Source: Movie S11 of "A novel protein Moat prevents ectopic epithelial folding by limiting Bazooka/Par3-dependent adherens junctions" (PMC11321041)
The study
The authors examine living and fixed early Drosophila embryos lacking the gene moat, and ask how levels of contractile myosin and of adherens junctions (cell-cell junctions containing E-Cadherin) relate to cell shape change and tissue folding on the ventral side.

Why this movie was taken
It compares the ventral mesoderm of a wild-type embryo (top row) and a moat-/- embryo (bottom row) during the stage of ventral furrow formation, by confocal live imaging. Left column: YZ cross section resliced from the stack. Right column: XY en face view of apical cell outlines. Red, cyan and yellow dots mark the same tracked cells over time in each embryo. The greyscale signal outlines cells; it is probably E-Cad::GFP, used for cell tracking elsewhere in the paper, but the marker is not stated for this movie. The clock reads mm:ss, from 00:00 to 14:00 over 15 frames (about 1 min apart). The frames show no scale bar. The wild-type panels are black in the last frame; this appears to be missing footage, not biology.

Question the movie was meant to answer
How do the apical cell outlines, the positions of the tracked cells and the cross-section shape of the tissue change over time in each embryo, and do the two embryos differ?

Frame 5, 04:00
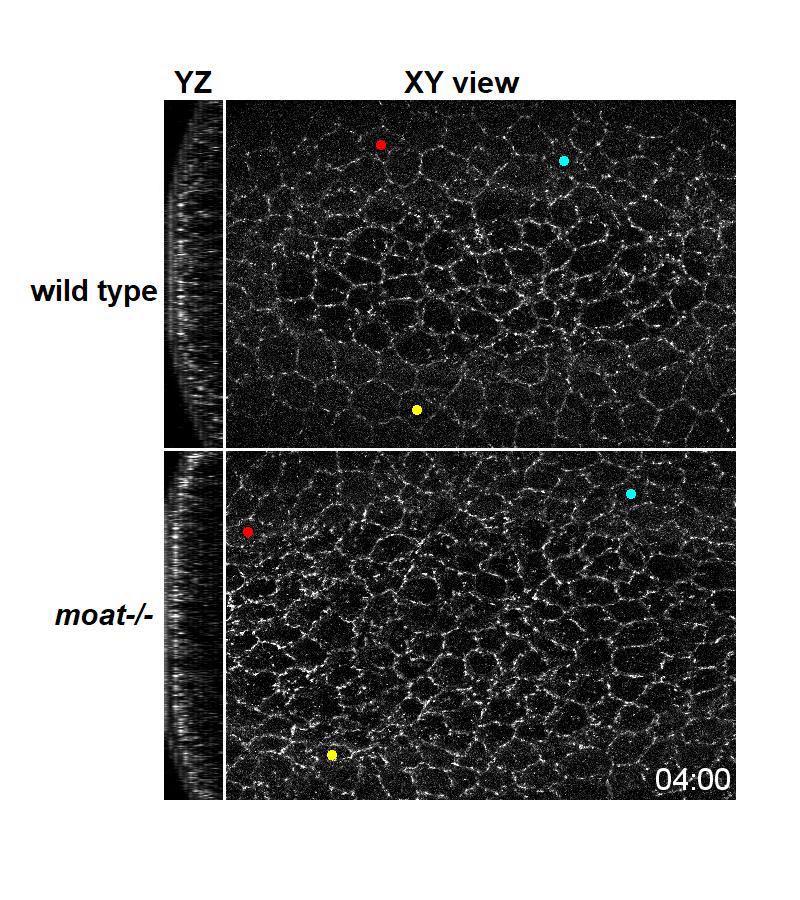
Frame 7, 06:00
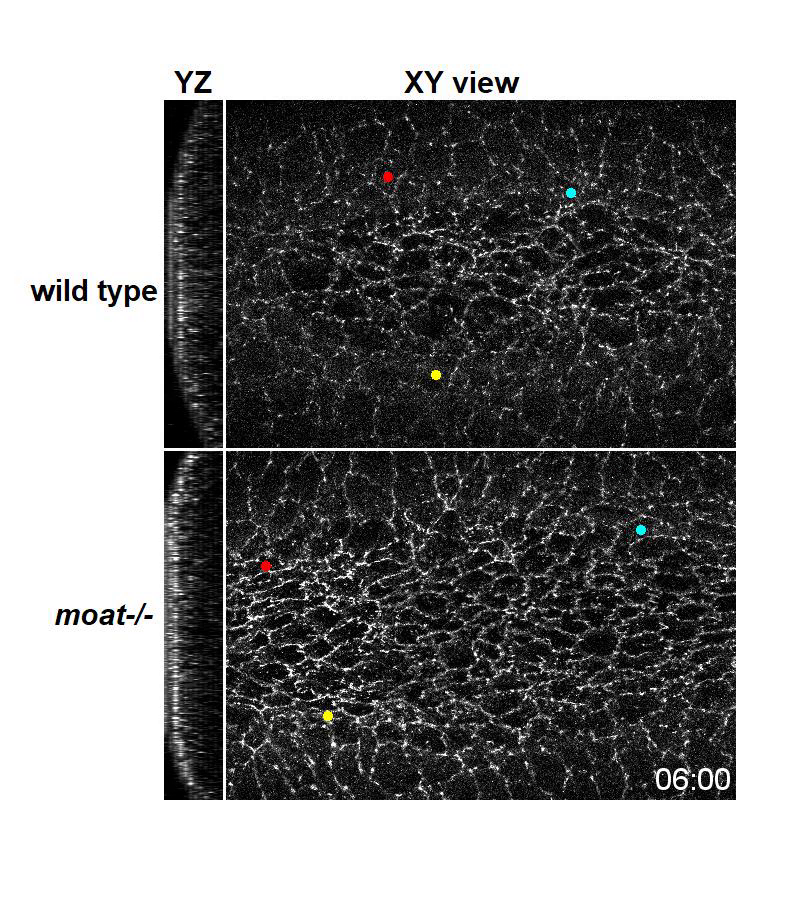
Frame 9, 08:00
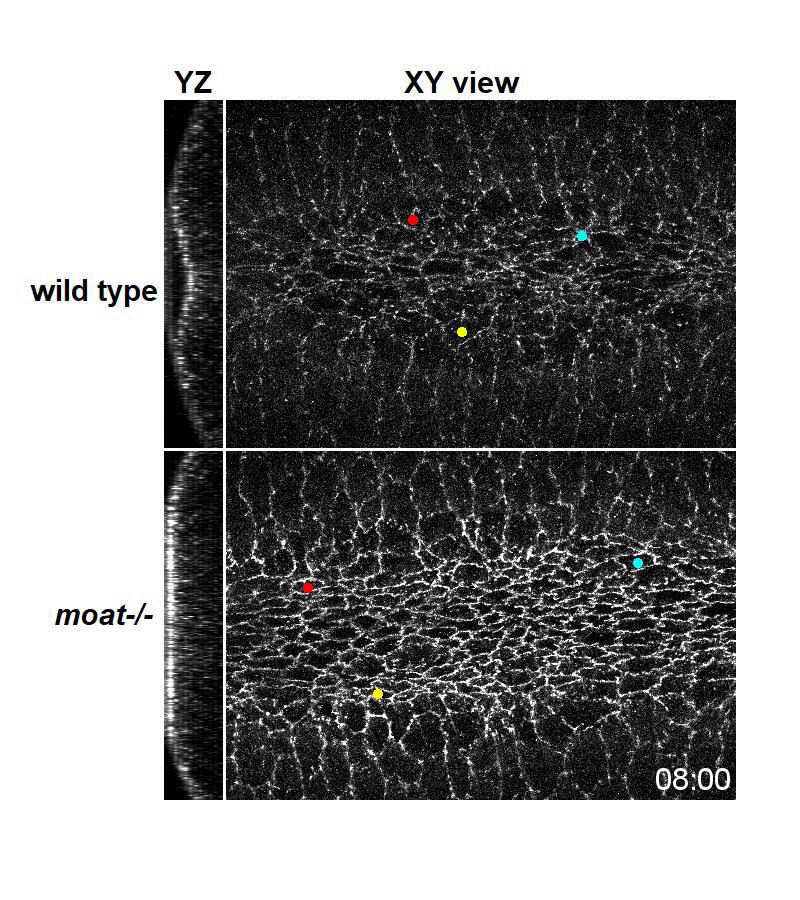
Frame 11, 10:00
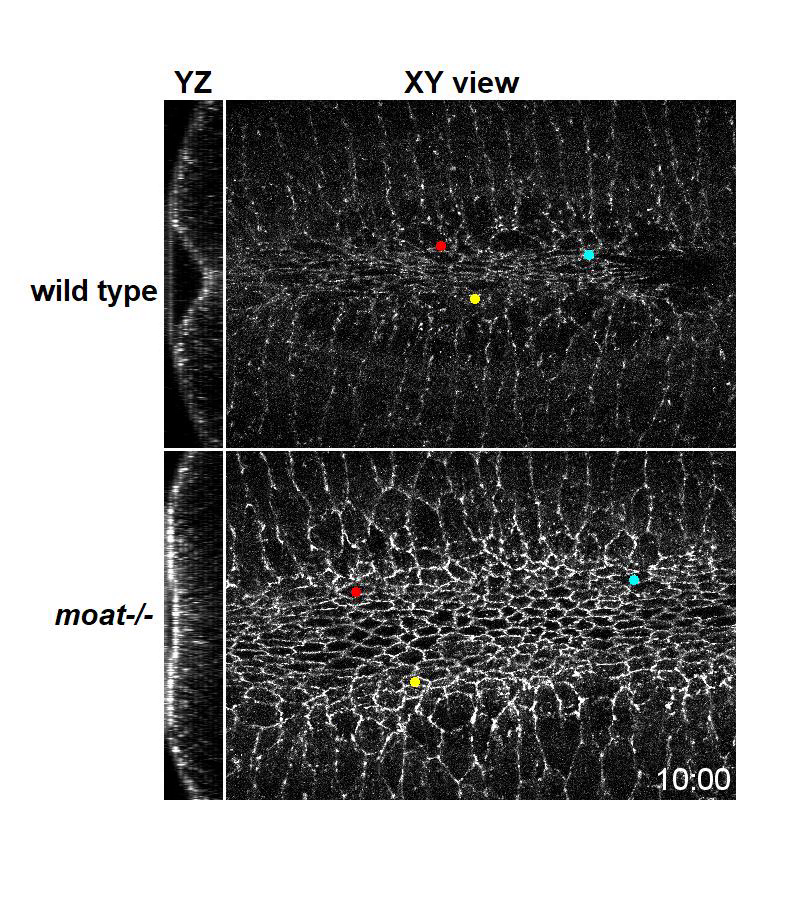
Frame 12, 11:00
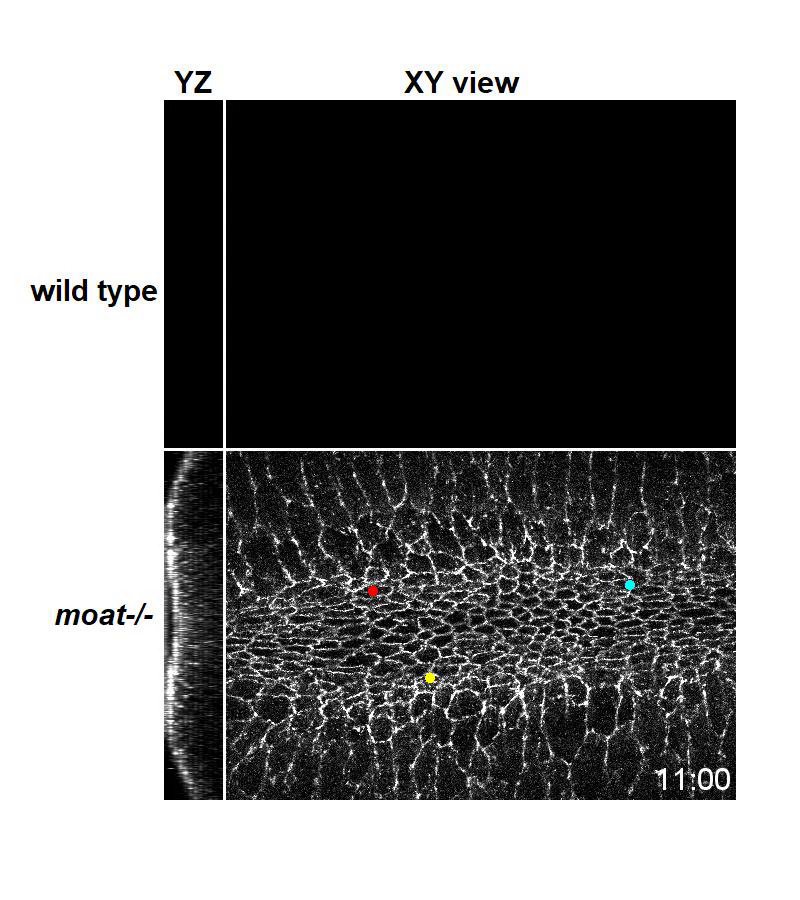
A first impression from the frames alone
The mutant sheet loses most of its surface area while staying almost flat. By 11:00 the mutant's marked cells are at about 30% of their starting separation across the midline and about 70% lengthwise. The patch they bound therefore has roughly a fifth to a quarter of its original surface area, yet the cross section shows only a slight dent. Wild type first dents at about half the starting flank separation, before any net lengthwise shortening, so at over twice that area fraction. Apical shrinkage alone therefore does not set when the sheet bends. If cell volume is conserved, the mutant cells must be lengthening, swelling below the apex, or pushing tissue sideways. Inference: tension or resistance on the basal or lateral side, or an evenly spread pull, could hold the sheet flat.

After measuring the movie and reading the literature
Mutant fly tissue shrinks before it folds
In the one moat mutant fly embryo shown, the marked ventral tissue lost about three quarters of its outer area while making only a shallow dent, whereas the one normal embryo had a similar dent with more than half its area left; the mutant then caught up quickly.

The evidence is one mutant and one wild-type embryo, and its cause is untested: no cell lengths, basal surfaces or myosin are visible, no other opened movie has a cross section (0 of 3), and the position of the section along the embryo is unknown.

The ventral mesoderm of the fly embryo shrinks its outer cell faces and then folds inward. The claim is that a moat mutant sheet loses most of its outer area while almost flat. In this pair that is seen. The marked mutant patch is at 0.36 of its projected area at 08:00 with no measurable dent, and at 0.22 at 11:00 with a dent of 1.2-2.0 µm. Wild type has a 1.9 µm dent at area 0.56, before lengthwise shortening. The mutant is shallower at 3 of 4 matched areas. Tilt correction does not remove the gap, and at 08:00 the flat band lies fully inside the strip.

Several measurements narrow the claim. The gap is transient: at area 0.155-0.17 both are about 5-6 µm deep, and matched on flank separation it has closed by about 0.27. Measured only between the marked rows, the gap at quarter area is 2.8 against 0.8 µm. Mean segmented cell area falls by 69%, not 78%, and counts in the patch drop from 77 to 51, so the patch's cells are not proved constant.

The likeliest cause is the one the authors give for slow folding: more flanking cells constrict, so the profile across the midline is flatter. My mutant areas are fairly even inside the patch and larger outside, but I have no wild-type equivalent, and a mild gradient appears by 13:00. Normal cells also constrict near the surface before rapid folding, so the mutant may prolong an ordinary phase. That is inference.

Rivals remain open. The mutant surface is flatter within the field, and altered embryo shape or a wider contractile domain can flatten furrows. Basal resistance is untested; raised basal myosin blocks folding but also net apical shrinkage. Lengthwise inflow may contribute.

The source reports even constriction, a shallow furrow and a 2.5 min mean delay in 10 and 11 embryos, and prints these frames. Flat ventral surfaces with delayed furrows are known from Neuralized perturbation, with weaker constriction. What is left as new is the depth-area comparison and late catch-up. Since this mutant reaches 5 µm near 13:00, at the slow end of Fig. 8D, the effect is probably exaggerated. Plotting depth against area in the authors' stacks would decide it.

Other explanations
None is excluded by this movie.
1. Mounting or embryo shape (0.20 as main cause of the gap in this pair). For: the mutant surface falls about 16-22 px at the field edges, wild type 28-37 px; Spn27A-RNAi and Fat2-RNAi embryos make wider, flatter indentations. Against: Fig. 8D shows delay across 11 mutants, though how shape varied among them is not reported.
2. Basal or lateral resistance, the first reader's inference (0.10). For: raised basal myosin blocks lengthening and folding. Against: those cells stayed columnar with no net apical shrinkage, unlike this mutant. Not imaged here.
3. Lengthwise shortening or inflow linked to folded ends (0.10). For: L falls to 0.68, and at 14:00 both ends of the field are dark and deep while the marked patch is open. Against: L is already 0.79 at 10:00, before gaps are visible in the field. Areas outside the field are unknown.
4. Measurement artefact as the whole explanation (0.05): tilt, clipping, unknown slice position, imperfect cell counts. Against: the tilt correction and the complete band at 08:00.
Lengthening, swelling or sideways flow under constant volume is sound reasoning, but none of the three was seen here.

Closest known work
NEAREST: PMC11321041 (source, opened): same embryos, even constriction, shallow furrow, delay. Left as new: only the depth-against-area comparison, the lengthwise shortening and the late catch-up, in 1 embryo per genotype.
PMC5693868 (opened passages): Neuralized loss or ectopic Brd, flat ventral surface (10 of 46 neur-degrad embryos) with extra-long ventral cells and delayed furrow; differs because apical contractility and collective constriction are reduced.
PMC5440693 (opened passages): Spn27A-RNAi and Fat2-RNAi, wider and flatter indentation, but constriction stalls at larger apical area.
PMC8896829 (opened passages): near-surface constriction then rapid folding, depth switch about 6 µm, buckling model.
PMC9187723 (opened passages): abrupt surface buckling beyond a threshold.
PMC6276876 (opened passages): basal myosin blocks lengthening and folding.
PMC7054018 (opened passages, review): graded contractility, citing Heer et al. 2017, which I could not open.

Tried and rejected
A first-crossing surface tracer locked onto the vitelline line or strip edge and was dropped for the ridge trace. Locating the YZ slice by correlation failed. Wild-type cell areas by row were not measured: automatic segmentation was poor. Mutant counts inside the triangle fell 77 to 51, leaving patch identity unproved. Clipping and tilt as sole explanations were rejected. S8 and S9 are flat views and could not test depth. A cleaner frame-1 recount and a wild-type row profile were not run within the remaining call budget.

